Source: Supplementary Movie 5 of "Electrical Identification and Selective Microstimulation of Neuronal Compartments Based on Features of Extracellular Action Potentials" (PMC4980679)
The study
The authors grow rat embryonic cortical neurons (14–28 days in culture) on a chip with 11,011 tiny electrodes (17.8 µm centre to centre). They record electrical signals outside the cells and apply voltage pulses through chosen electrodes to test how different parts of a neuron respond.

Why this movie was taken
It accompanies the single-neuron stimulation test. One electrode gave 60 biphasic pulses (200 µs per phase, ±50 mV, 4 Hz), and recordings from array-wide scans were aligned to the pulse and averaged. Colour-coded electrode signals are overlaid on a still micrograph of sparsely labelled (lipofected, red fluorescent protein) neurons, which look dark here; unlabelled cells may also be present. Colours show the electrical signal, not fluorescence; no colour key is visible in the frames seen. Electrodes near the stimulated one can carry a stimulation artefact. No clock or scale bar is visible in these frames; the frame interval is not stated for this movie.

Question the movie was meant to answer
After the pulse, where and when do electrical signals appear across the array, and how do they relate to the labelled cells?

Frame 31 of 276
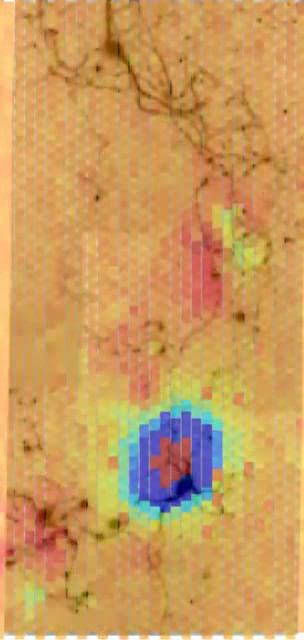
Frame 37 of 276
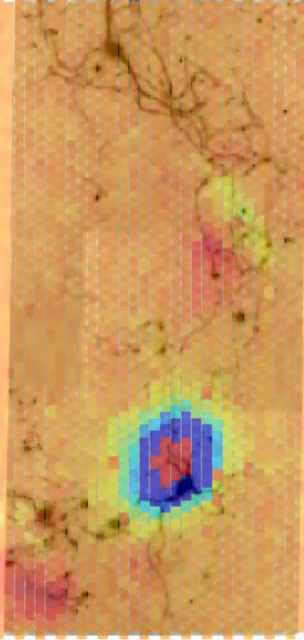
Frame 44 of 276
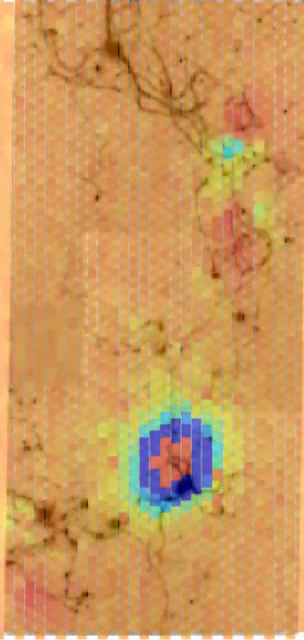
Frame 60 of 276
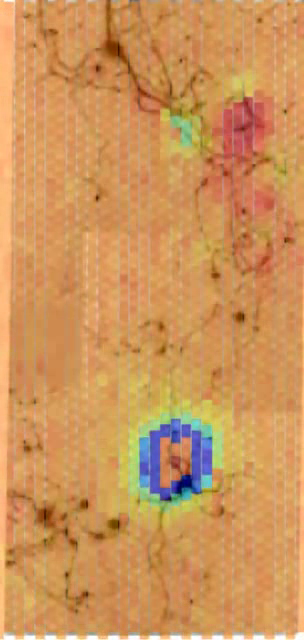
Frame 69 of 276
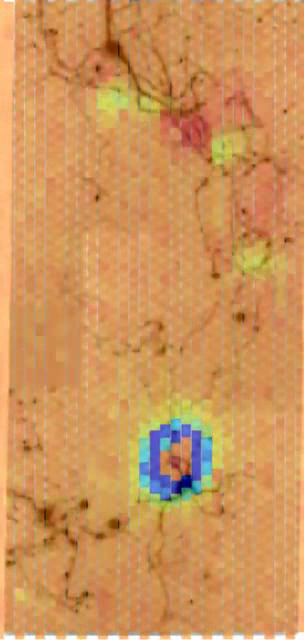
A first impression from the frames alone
A weaker second wave may retrace the first spike's whole route, including its branching, about 25 frames later. Seen: after the first sink and its opposite-polarity trail pass, faint sinks reappear in order at sites already visited: the mid-route labelled processes (about frames 31-44), the lower looping region, where two foci appear (56-63), the thick branches (69-79) and near the arbor's soma (103-104). The lag behind the first sink is roughly 20-32 frames at each place. The two foci near frame 63 lie close to the pair formed when the first spike divided near frame 31. On the lower route a faint sink returns among the neighbouring labelled processes at 37-44. My notes had only two isolated later sinks starting near frame 63. Inference: at 50 µs per distinct frame (borrowed from companion movies) the lag is about 1 ms. That is much longer than the 0.2 ms between pulse phases and close to the refractory limit for one axon. The average may mix trials with direct axonal firing and trials with a later spike, for example one starting at the initial segment; a slower parallel axon or a third phase of the first waveform also fits.

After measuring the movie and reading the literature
Late signals fit side branches, not second spike
In one averaged recording of one nerve cell, faint late signals do not repeat the first impulse's whole route: at the loop they cross it backwards, which fits a slower side branch of the same axon, while a shorter stretch higher up remains unexplained.

What could not be tested comes first. The claim of a second spike needs single trials, graded voltage, synaptic blockers and full traces from spontaneous spikes. None is available, so no cause is shown. All counts come from one averaged movie of one neuron.

A pulse launches an action potential that runs up a labelled route and branches. The first reader saw faint sinks return to visited ground and suggested a second spike about 1 ms later repeating the route. I removed duplicated frames, decoded colour to a signed signal and measured traces. Late sinks are there. They are not one wave.

At the loop the late sink crosses 6 of 6 points in the reverse of the first wave's order (d52 to d63 late, d20 to d29 first), while a sister front moves into new ground. The late upper focus peaks before the late sink reaches (215,247), again opposite to the first wave. Second troughs are missing at two sites between and near noise level at the hub. A spike following down the same axon would do none of this.

The source figure agrees for the loop. Fig 5d plots this late group, and Fig 5e, averaged on the cell's own spontaneous spikes, has it too. The simplest reading is one spike in a longer or slower collateral passing back by the route. The connecting stretch was not traced.

Two results go against a tidy story. On the upper segment the late focus moves in the same direction as the first wave (six points), so local retracing is real. And 3 of 3 electrodes there are late in the evoked map but at first-wave time in the spontaneous one. A switch in which trough was picked would explain this (ratio 0.74 at one site), but an evoked-only spike or another neuron is not excluded. I hold the collateral reading there at about 0.6.

Lower on the upper route the late sink is broad, about 0.13 of the first trough, with no source following at 3 of 3 sites. An after-phase is likely. Movies S1 and S2 show weak after-negativity in 6 of 6 segments, but smaller (0.04-0.08), upward biased and poorly correlated with the first trough, so this support is modest. The lower-left counterparts were not measured.

The nearest opened papers (PMC5633342, PMC7612575, PMC10444024) deal with branch-wise arrival or overlapping signals. What is left as new is small: timing detail on arrivals already plotted. Figs 8 and S4, on the same neuron at 100 Hz, were not opened.

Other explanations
1. Second spike repeating the whole route in some trials. For: late sinks at many visited sites; same direction on the upper segment; lag about 1 ms at 50 µs per sample. Against: loop reversed at 6 of 6 points, gaps, unequal lag, loop focus in the spontaneous map. About 0.05.
2. Fixed third phase for everything. For: fits (C). Against: sharp foci with ratios up to 0.74 and their own sources. About 0.02.
3. Slow parallel axon for (C). For: broad, lagging, not proportional to the first trough. Against: no following source, little motion resolved. About 0.25.
4. Another neuron, driven synaptically or directly. For: unlabelled cells exist. Against for the loop: 5e has it. About 0.07 for the loop, 0.2 for the upper focus.
5. Reflected spike. For: first front ends at (290,227) d42 and a backward sink starts at (265,243) d52. Against: sister front into new ground; nothing tests the mechanism. About 0.05.
6. Noise or duplicated frames. Against: sharp foci are about 14-19 times noise SD and coherent across points; duplicates removed. Rejected for the foci.

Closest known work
PMC4980679 (source, opened): Fig 5d/e already plot the late arrivals for this cell, including the loop group in the spontaneous map. Left over: the sample-by-sample reverse order at the loop, the broad after-negativity, and the two troughs at the upper site.
PMC5633342 (opened, passages): nearest outside paper; cortical axonal arbors on the same kind of 11,011-electrode chip, with arrival times along branches. Other cells; in the passages seen, no case of one branch passing back by another.
PMC7612575 (opened, one passage): automated axon tracking; discards overlapping ground-truth branches (within 15 µm). Related difficulty, no such case seen.
PMC10444024 (opened, passages): links peaks into trajectories and notes overlapping signals of neighbouring neurons.
PMC5021702 (abstract only, not opened): signal shapes on this kind of array.

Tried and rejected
One second wave with fixed lag: rejected by reverse order at the loop and lags of 28, 22 and 17. One third phase for all: rejected by ratios 0.04 to 0.74 and by sources after the sharp foci. The t1-lag correlation (-0.61, 185 points) mixes branch and after-phase points, so I do not rest on it. Microvolts: not given, no key. Speeds in m/s: not given, scale uncertain. Electrode-lattice detection failed, so smoothed patches were used. The automatic late peak at (170,111), d52, was the first wave's tail and was discarded.

